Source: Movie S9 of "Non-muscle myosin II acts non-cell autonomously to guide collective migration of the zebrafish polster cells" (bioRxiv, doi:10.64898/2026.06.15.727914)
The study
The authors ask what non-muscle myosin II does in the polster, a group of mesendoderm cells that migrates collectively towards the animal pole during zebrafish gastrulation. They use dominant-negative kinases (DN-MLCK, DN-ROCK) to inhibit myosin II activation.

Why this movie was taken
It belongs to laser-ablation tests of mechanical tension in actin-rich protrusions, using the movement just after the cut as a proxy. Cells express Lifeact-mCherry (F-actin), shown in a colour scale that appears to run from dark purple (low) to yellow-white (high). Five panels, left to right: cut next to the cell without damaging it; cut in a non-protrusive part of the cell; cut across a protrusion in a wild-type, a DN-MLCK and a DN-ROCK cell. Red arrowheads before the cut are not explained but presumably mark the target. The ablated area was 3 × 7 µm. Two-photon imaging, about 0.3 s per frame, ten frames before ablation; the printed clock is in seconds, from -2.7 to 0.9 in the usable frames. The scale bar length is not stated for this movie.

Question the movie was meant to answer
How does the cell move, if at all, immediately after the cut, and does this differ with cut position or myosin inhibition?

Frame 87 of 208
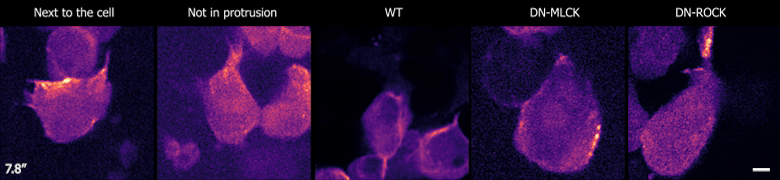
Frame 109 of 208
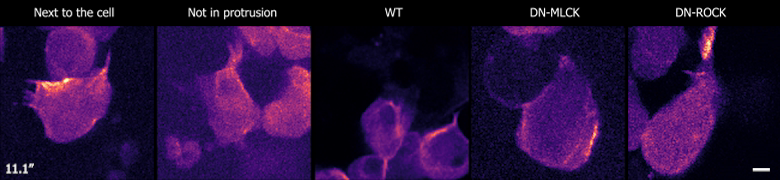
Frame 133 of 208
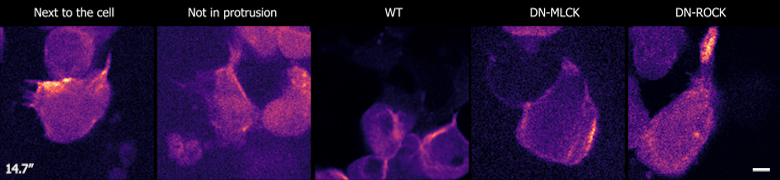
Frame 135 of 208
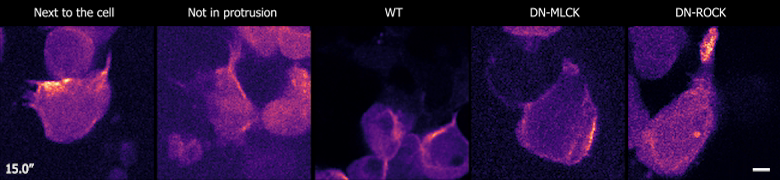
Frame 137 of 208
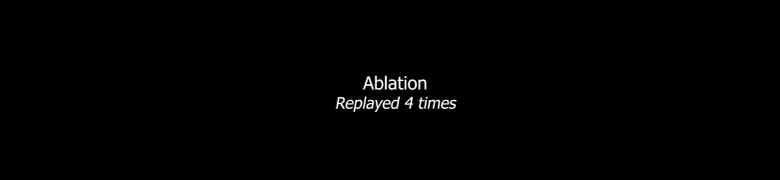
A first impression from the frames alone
Both wounded cells without inhibitor produce a delayed haze, several seconds after the wound first looks stable. Seen: in the WT and body-cut cells, dim Lifeact haze becomes evident only around 5.7-8 s and widens afterwards, although the body-cut notch had already filled by about 2.4 s. The DN-MLCK and DN-ROCK cells show no clear haze of this kind over the same time, although the DN-MLCK cell dims. Inference: the delayed haze may be bleb or leak driven by a contractile pulse that needs myosin activation, so that cortical contraction reopens or inflates a briefly sealed wound. This would be a second, later myosin-dependent readout separate from the immediate recoil. The body-cut cell is presumed not to express a dominant negative. Dose of laser damage and expression level are alternatives, and each condition is one cell.

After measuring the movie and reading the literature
Faint haze around laser-cut cells; cause unresolved
After a laser cut, faint blebs or leaked material spread from the wound side of both cells with normal myosin, but in one of them this began at once, and with one cell per condition the movie cannot show that a delayed myosin-driven pulse causes it.

What cannot be settled comes first. The movie has one cell per condition and no membrane marker, dye or matched laser damage, so neither the cause of the haze nor its dependence on myosin is tested.

Polster cells were cut to test tension in their protrusions. The first reader saw a delayed haze from two wounded cells without inhibitor, none from two myosin-inhibited cells, and suggested a delayed contractile pulse.

The haze is real in 2 of 2 uninhibited wounded cells. Beside the WT cell a dark compartment brightens from 2.3 to 12.3 while remote background stays flat. Around the body-cut cell a dim shell grows from 377 to 1445 pixels. The off-cell control shows none.

The delay is partly real. The body-cut cell bulges between 0.9 and 3.3 s, while its notch fills, so there is no silent interval. A second lobe appears at 5.7-6.9 s. Most later widening is the bright cytoplasm receding behind a nearly fixed outer edge. In WT the compartment creeps up from the first seconds and accelerates at 6.3-7.6 s.

The contrast with inhibited cells mostly survives but is weak. DN-ROCK has no haze at its wound. DN-MLCK is ambiguous: background on its right rises from 16.6 to 21.6, but most strongly at the lower right, far from the wound, which fits out-of-focus material better than a leak. This corrected my first reading.

A pulse should change retraction, yet the WT front retreats at 2.4-3.7 px/s without a clear burst. DN-MLCK also shrinks. Wound severity is not proven either: signal remaining after correction by an uncut cell is 0.62-0.75 body-cut, 0.85 WT, 0.87 DN-MLCK and 0.92 DN-ROCK, so WT and DN-MLCK hardly differ.

The best explanation is blebbing plus leakage from laser wounds. The WT compartment fills almost evenly behind a brighter advancing front, as for leaked protein in a fluid gap with a bleb; this is inferred. Lifeact entering an unlabelled neighbour is not excluded.

The paper measures only immediate recoil and shows 0 and 0.9 s; keyword searches of text and supplement found nothing later. Blebbing is normal in this lineage (PMC2994655). Laser wounds in MCF7 cells close in about 5-7 s (PMC7895973), and myosin II is dispensable for closure in laserporated dividing cells (PMC8156316). What remains new is a two-cell description of a known kind of event.

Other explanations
1. Delayed myosin-driven contractile pulse reopening a sealed wound (about 12%). For: late step at about 6-7 s in 2 of 2 uninhibited cells; no clear wound-site haze in DN-ROCK and only an ambiguous one in DN-MLCK. Against: WT front retracts without a clear burst (3.7, 2.6, 3.4, 2.4, 2.6, 2.7 px/s); the body-cut bulge starts at once; DN-MLCK also shrinks. Needs replicates at matched damage.

2. Cell or focus shift bringing out-of-focus material into the plane (about 15% for WT and body-cut; the likelier account of the DN-MLCK lower-right rise). For: single plane, neighbours move; DN-MLCK rise is strongest far from its wound. Against, for WT: a bounded compartment fills while the next profile is flat.

3. Display, bleaching or compression (about 3%). Against: remote backgrounds flat, haze is a gain. Bleaching or other fading does account for part of the dimming: uncut reference cells fall to 0.86 (WT) and 0.76 (DN-MLCK).

4. Laser-made opening or fusion letting Lifeact enter an unlabelled host neighbour (about 5%). For: bounded compartment fills; the schemes mark Lifeact in donor cells only. Against: it was dimmer than the next dark profile (2.3 against 4.4), more like a fluid gap. Not excluded.

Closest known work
Nearest opened: PMC2994655 (Diz-Muñoz 2010; keyword passages): zebrafish prechordal plate progenitors, the same lineage, bleb, and membrane-cortex attachment controls it. Same: cells, blebs. Differs: no laser wound in the passages read.

PMC8156316 (passages): laserporated dividing cells close wounds equally fast with or without myosin II. Same: single-cell laser wound, myosin test. Differs: other organism, no haze.

PMC7895973 (passages): laser-injured MCF7 cells close holes in 5.45 ± 2.25 or 6.81 ± 4.69 s. Same: seconds timescale. Differs: cell type, calcium readout.

Tinevez 2009, 'Role of cortical tension in bleb growth': cited in PMC2994655, not openable. From memory, cortex ablation induces blebs that depend on tension; a lead only.

Left as new: only the description of such haze after cuts in polster cells in vivo, in two cells.

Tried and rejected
My first reading, that the DN-MLCK cell leaks like the others and refutes the contrast, was withdrawn: its haze is strongest far from the wound.
My reading that haze simply follows loss of contents was weakened: after correction WT 0.85 and DN-MLCK 0.87 hardly differ.
Contractile pulse in WT retraction: none clear.
Broken-line onsets in the body-cut panel: growth from the first post-cut frame, some intervals very wide; contours used instead.
Whole-panel brightening: remote backgrounds flat.
Saturation: at most 0.16% of pixels.
Fixed 'WT front gap' region crossed the retracting edge; discarded.
Haze in uncut cells of S8 and S10: none noticed in still frames, not measured.

